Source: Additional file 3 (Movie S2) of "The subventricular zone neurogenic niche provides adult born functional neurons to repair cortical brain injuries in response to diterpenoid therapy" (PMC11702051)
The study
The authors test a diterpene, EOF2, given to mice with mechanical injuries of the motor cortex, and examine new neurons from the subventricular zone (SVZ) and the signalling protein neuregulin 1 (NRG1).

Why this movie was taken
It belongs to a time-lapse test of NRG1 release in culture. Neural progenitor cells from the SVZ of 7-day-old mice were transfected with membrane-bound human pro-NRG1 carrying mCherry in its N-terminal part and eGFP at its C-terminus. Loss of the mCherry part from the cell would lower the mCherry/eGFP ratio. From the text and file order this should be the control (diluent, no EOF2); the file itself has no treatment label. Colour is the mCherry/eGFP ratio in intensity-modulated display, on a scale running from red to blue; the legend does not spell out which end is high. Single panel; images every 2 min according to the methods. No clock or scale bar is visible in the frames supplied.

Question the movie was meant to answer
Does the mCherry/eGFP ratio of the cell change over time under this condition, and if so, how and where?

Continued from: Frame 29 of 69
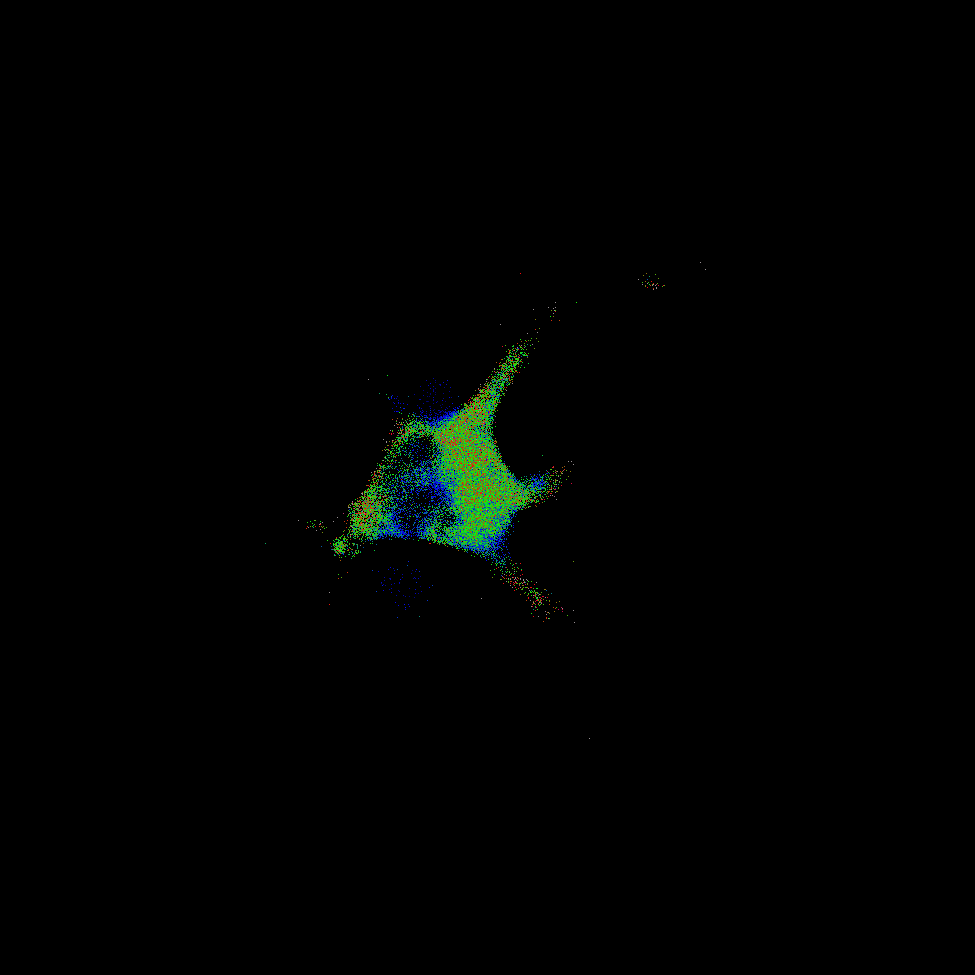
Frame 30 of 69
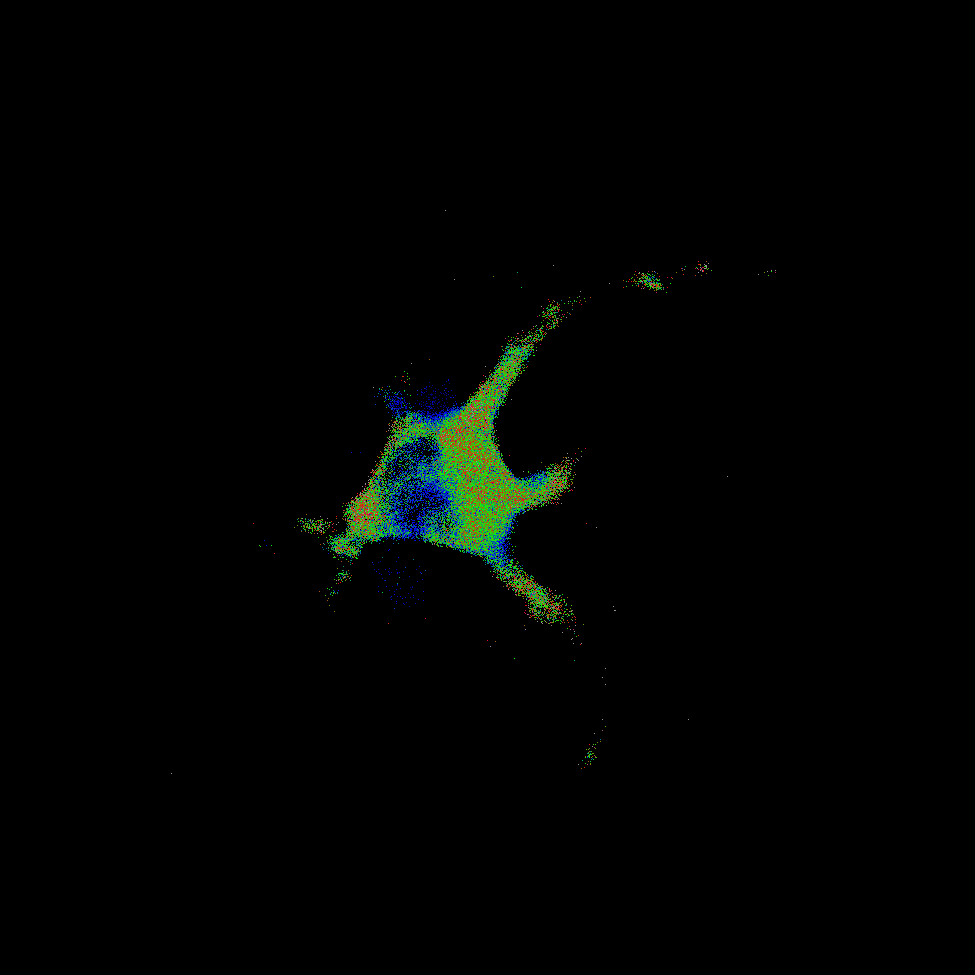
The cell still carries tagged pro-NRG1 along its whole arbor, so the thinning 2 minutes ago was neither release nor retraction. All the processes and the thin soma margin fill in together within one interval, and distal patches far along both long processes reappear at their old sites, too fast for regrowth or transport from the soma. A return of focus to the flat periphery remains the likeliest cause.

The ratio reverses as well. The lower soma is again mostly mid-scale, and the thick cytoplasm and opposite corner regain points at the end away from the nuclear side. The nuclear-side value persists at the base of the lower process, as before.

The round bodies should not be treated as one group: the small one by the upper soma corner grows denser with the processes and gains some mid-scale points, whereas the one below the soma does not brighten. The small one may therefore be a protrusion of this cell at a similar height.

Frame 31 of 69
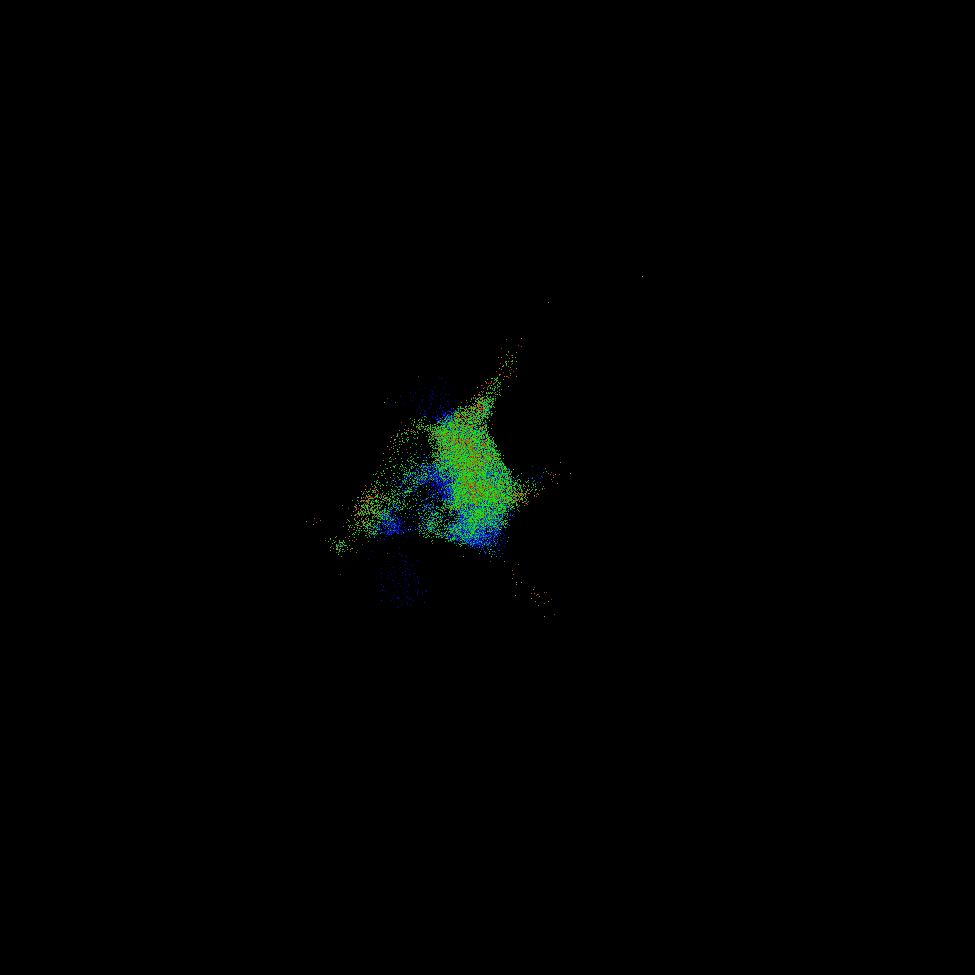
The cell probably has not released NRG1 here: it repeats the abrupt, reversible loss seen at frame 23. Within 2 minutes the distal segments vanish, the lower process is reduced to scattered points and the thin soma margin becomes sparse, while the thick cytoplasm keeps a mid-scale core. Shedding should spare the eGFP tail. The round body below the soma persists undiminished, so focus has probably lifted off the flat periphery again, although the body above thins by more than half and a dip in detection may contribute. Retraction is unlikely, since the remaining points lie on the old paths.

The lower soma again moves toward the nuclear-side value, and the thick cytoplasm has fewer points at the opposite end. Because this shift has twice reversed as the processes returned, it probably reflects the optical slice or signal strength rather than cleavage.

The small body at the upper soma corner nearly disappears with the processes, which supports its being a low protrusion of this cell. The spot in the short process also almost vanishes this time, weakening the idea that it sits well above that process.

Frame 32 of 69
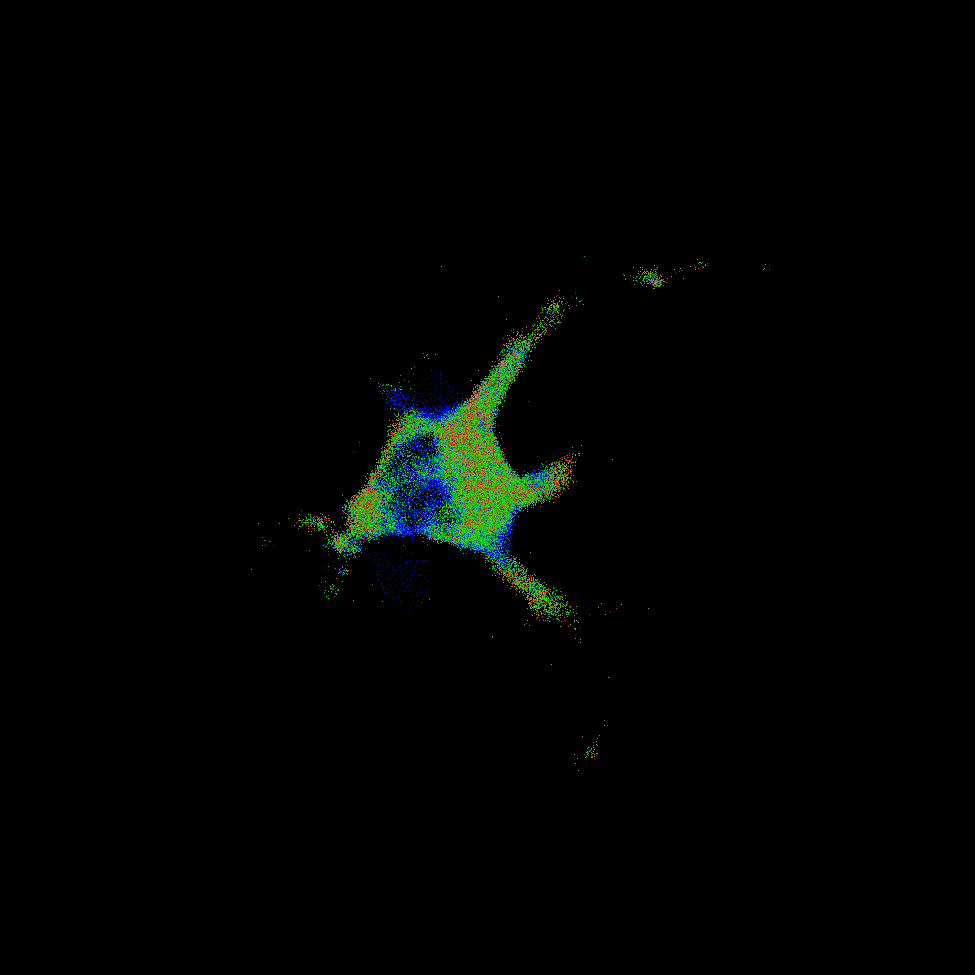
The cell still holds tagged pro-NRG1 throughout its arbor, so the loss 2 minutes ago was neither release nor retraction. All the processes and the thin soma margin fill in together, and isolated distal patches reappear far along the paths of both long processes, faster than regrowth or transport could plausibly achieve. The body below the soma barely changes, which again favours focus returning to the flat periphery.

The ratio recovers with the signal: the lower soma is mostly mid-scale, and the thick cytoplasm and opposite corner regain many points at the end away from the nuclear side. That makes a third reversal, so these swings need no change in cleavage, though slow basal shedding could be hidden beneath them.

The small body at the upper soma corner returns with the processes, supporting a low protrusion. The spot in the short process also returns, along its edge, so it probably lies at a similar height to that process, not well above it.

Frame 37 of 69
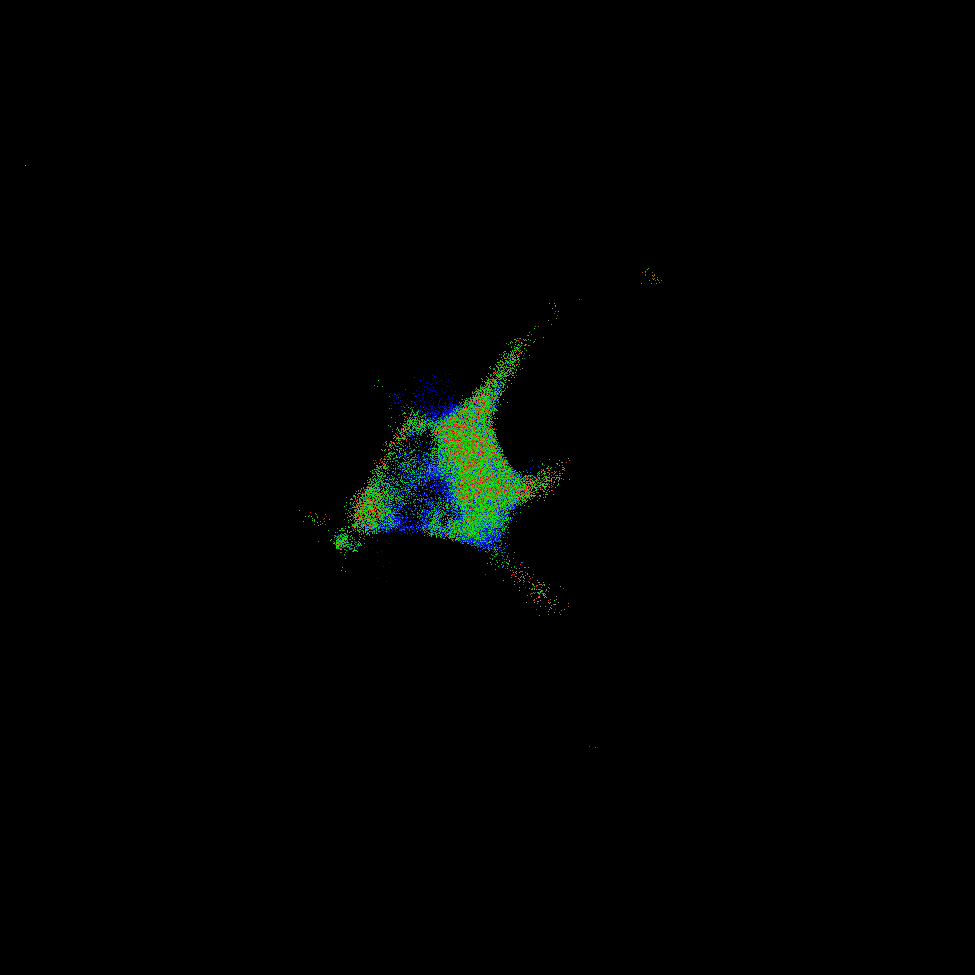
The cell still shows no lasting loss of the mCherry part over these 10 minutes. Its processes thin, fill in over about 4 minutes to their densest and farthest extent of this interval, then thin sharply within 2 minutes, always along the same paths. That is too fast and coordinated for regrowth and retraction, and shedding should spare the eGFP tail, so focus shifts remain likeliest.

The ratio follows the same cycle. The thick cytoplasm, opposite corner and processes gain many points at the end away from the nuclear side when signal is densest, then lose them, while the lower soma returns toward the nuclear-side value. This coupling points to optical slice or signal strength rather than cleavage.

The body below the soma, however, fades as the processes reach their densest and does not return when they thin, while the larger body above persists. It has probably drifted or moved out of the plane independently, so my earlier use of it as a focus reference was too confident.

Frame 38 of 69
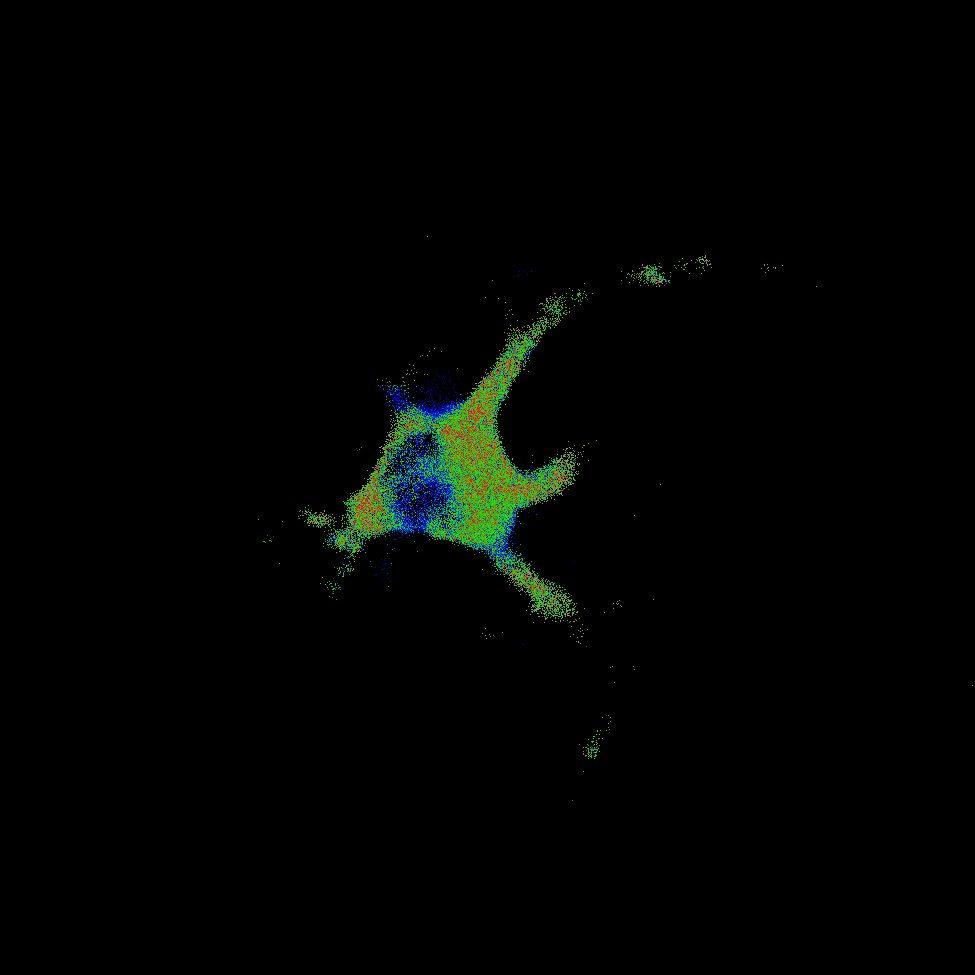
The cell still holds tagged pro-NRG1 throughout its arbor, so the sharp thinning 2 minutes ago was neither release nor retraction. All the processes and the thin soma margin fill in within one interval, and patches far along both long processes regain signal on their old paths, too fast for regrowth or transport from the soma. The larger body above the soma grows slightly sparser meanwhile, which argues against a general gain in detection and fits focus returning to the flat periphery.

The ratio swings back too. The thick cytoplasm, opposite corner and lower soma regain many points at the end away from the nuclear side, while the probable nuclear region keeps its own value. That contrast within the cell is lasting; the swing probably reflects optical slice or signal strength rather than cleavage. Slow basal shedding stays unresolved.

The small body at the upper corner again thickens with the processes, supporting a low protrusion. The body below the soma remains very faint, so it still has not followed the arbor's recovery.

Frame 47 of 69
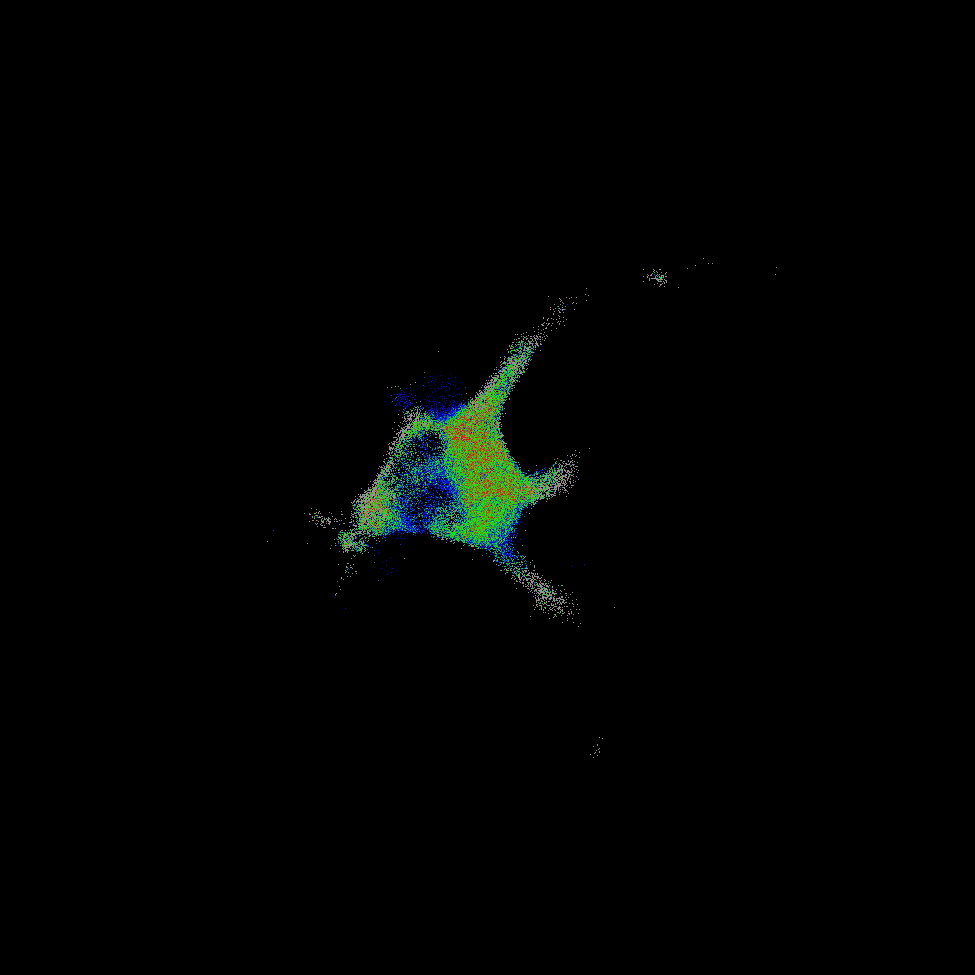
The cell shows no lasting loss of the mCherry part over these 18 minutes. All its processes and the corner of the soma beyond the nucleus lose their mapped ratio in repeated lapses rather than one gradual decline: partly at about 6 minutes into the interval, largely at about 10 to 12, and partly again at the end, with recovery within about 2 minutes in between. Fresh pro-NRG1 could hardly reach every process that quickly. The thick cytoplasm keeps almost the same ratio throughout.

The mapped ratio and signal density come apart here: the processes are still well filled when their ratio first lapses, and it returns while they are sparser than at the start. My earlier coupling of ratio to focus was therefore too simple. The unmapped points collect at a single overflow value instead of spreading toward it, so one channel dropping below its detection floor is the likelier cause.

The far patches of both long processes end much sparser, even though the ratio recovered in between. They stay on their old paths, so retraction is unlikely; bleaching, turnover of tagged protein or focus could explain the decline, with slow shedding unresolved.

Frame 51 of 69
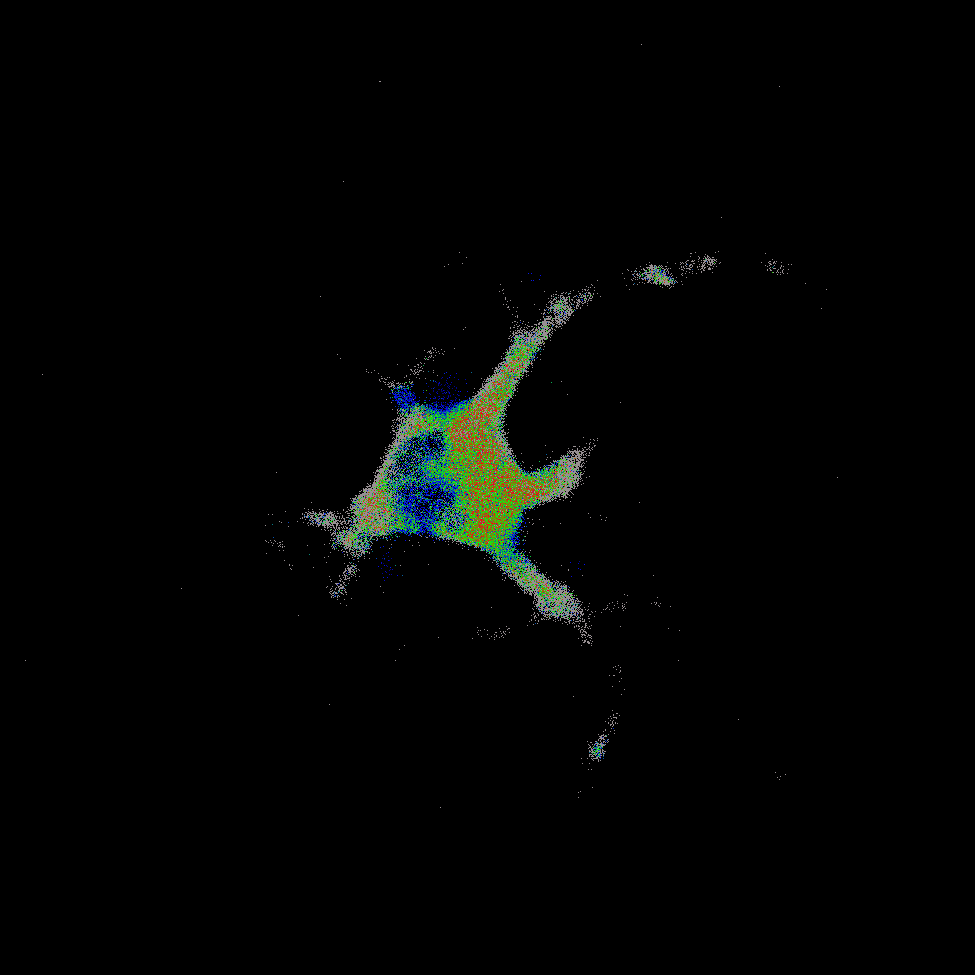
The cell still holds tagged pro-NRG1 to the far ends of its arbor, so the distal decline in the last note was not permanent bleaching, turnover or shedding. For about 6 minutes the processes stay sparse while their ratio returns, lapses and partly returns. Within the next 2 minutes all of them fill in, and distant patches of both long processes reappear at their old sites, too fast for regrowth or transport.

Focus returning to the flat periphery remains likely, but the body below the soma also strengthens and isolated points appear in the background, so a general rise in detection may contribute. Fine side branches now visible, including two from the small upper-corner body, are probably thin protrusions, which supports that body being part of the cell.

The thick cytoplasm shifts by about a tenth toward the end away from the nuclear side, slightly beyond its value in the densest earlier frame, which fits a slow rise in ratio beneath the fluctuations. Process margins and tips stay unmapped despite dense signal, unlike in that earlier frame, so sparse protein alone cannot explain it. Because the mapped points beside them do not move toward the limit, a channel mismatch is likelier than a different peripheral ratio.

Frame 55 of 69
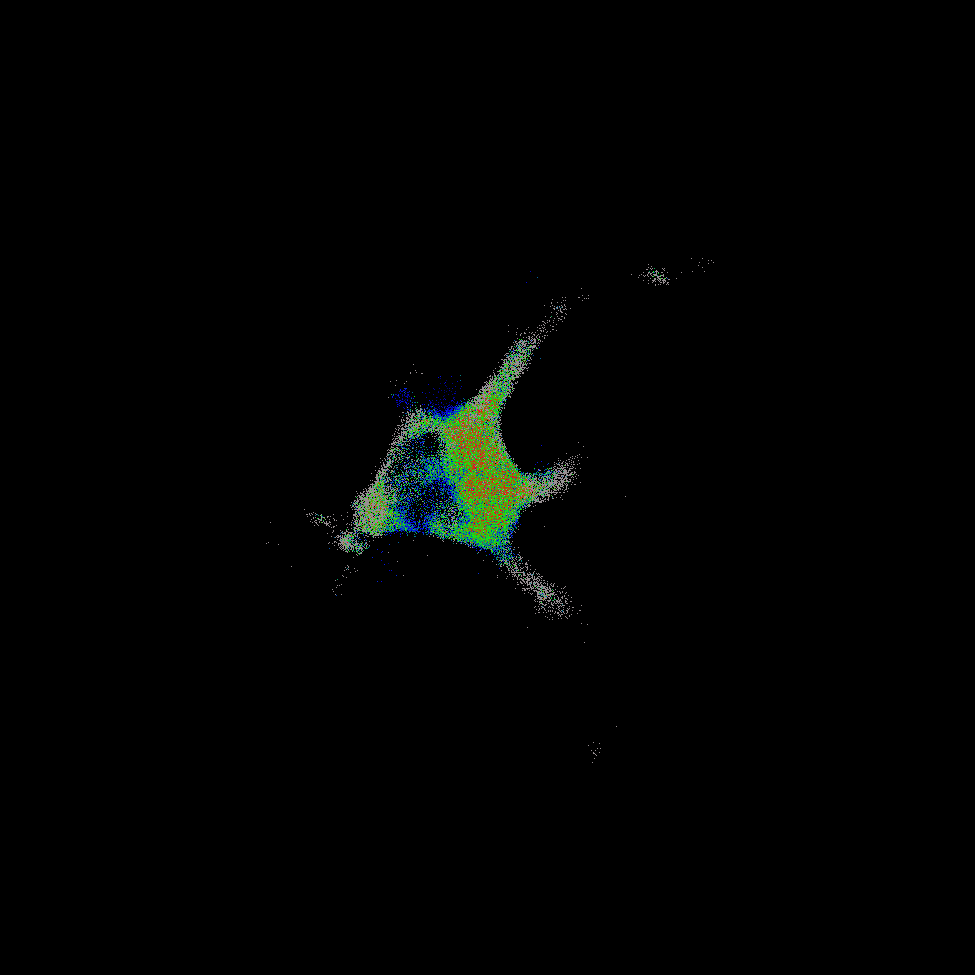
The cell keeps a steady ratio in its thick cytoplasm over these 8 minutes, so no release of the mCherry part is apparent where pro-NRG1 is probably most abundant. The periphery thins within 2 minutes, refills by the next frame along its old paths and stays dense for another, then thins sharply at the end, with the far patch of the lower process nearly gone. Earlier losses like this reversed, and shedding should spare the eGFP tail, so neither retraction nor release is indicated yet.

The two thinnings differ. In the first, much of the processes keeps a mapped ratio, with the lower process base shifting toward the nuclear-side value. In the second, most of that process loses its mapped ratio. Low signal alone therefore does not set the peripheral ratio; unequal fluctuation of the two channels is a likely contributor.

The nuclear side, the upper-corner body and the body below the soma also become sparser in the second thinning, so a general drop in detection now looks at least as likely as focus.

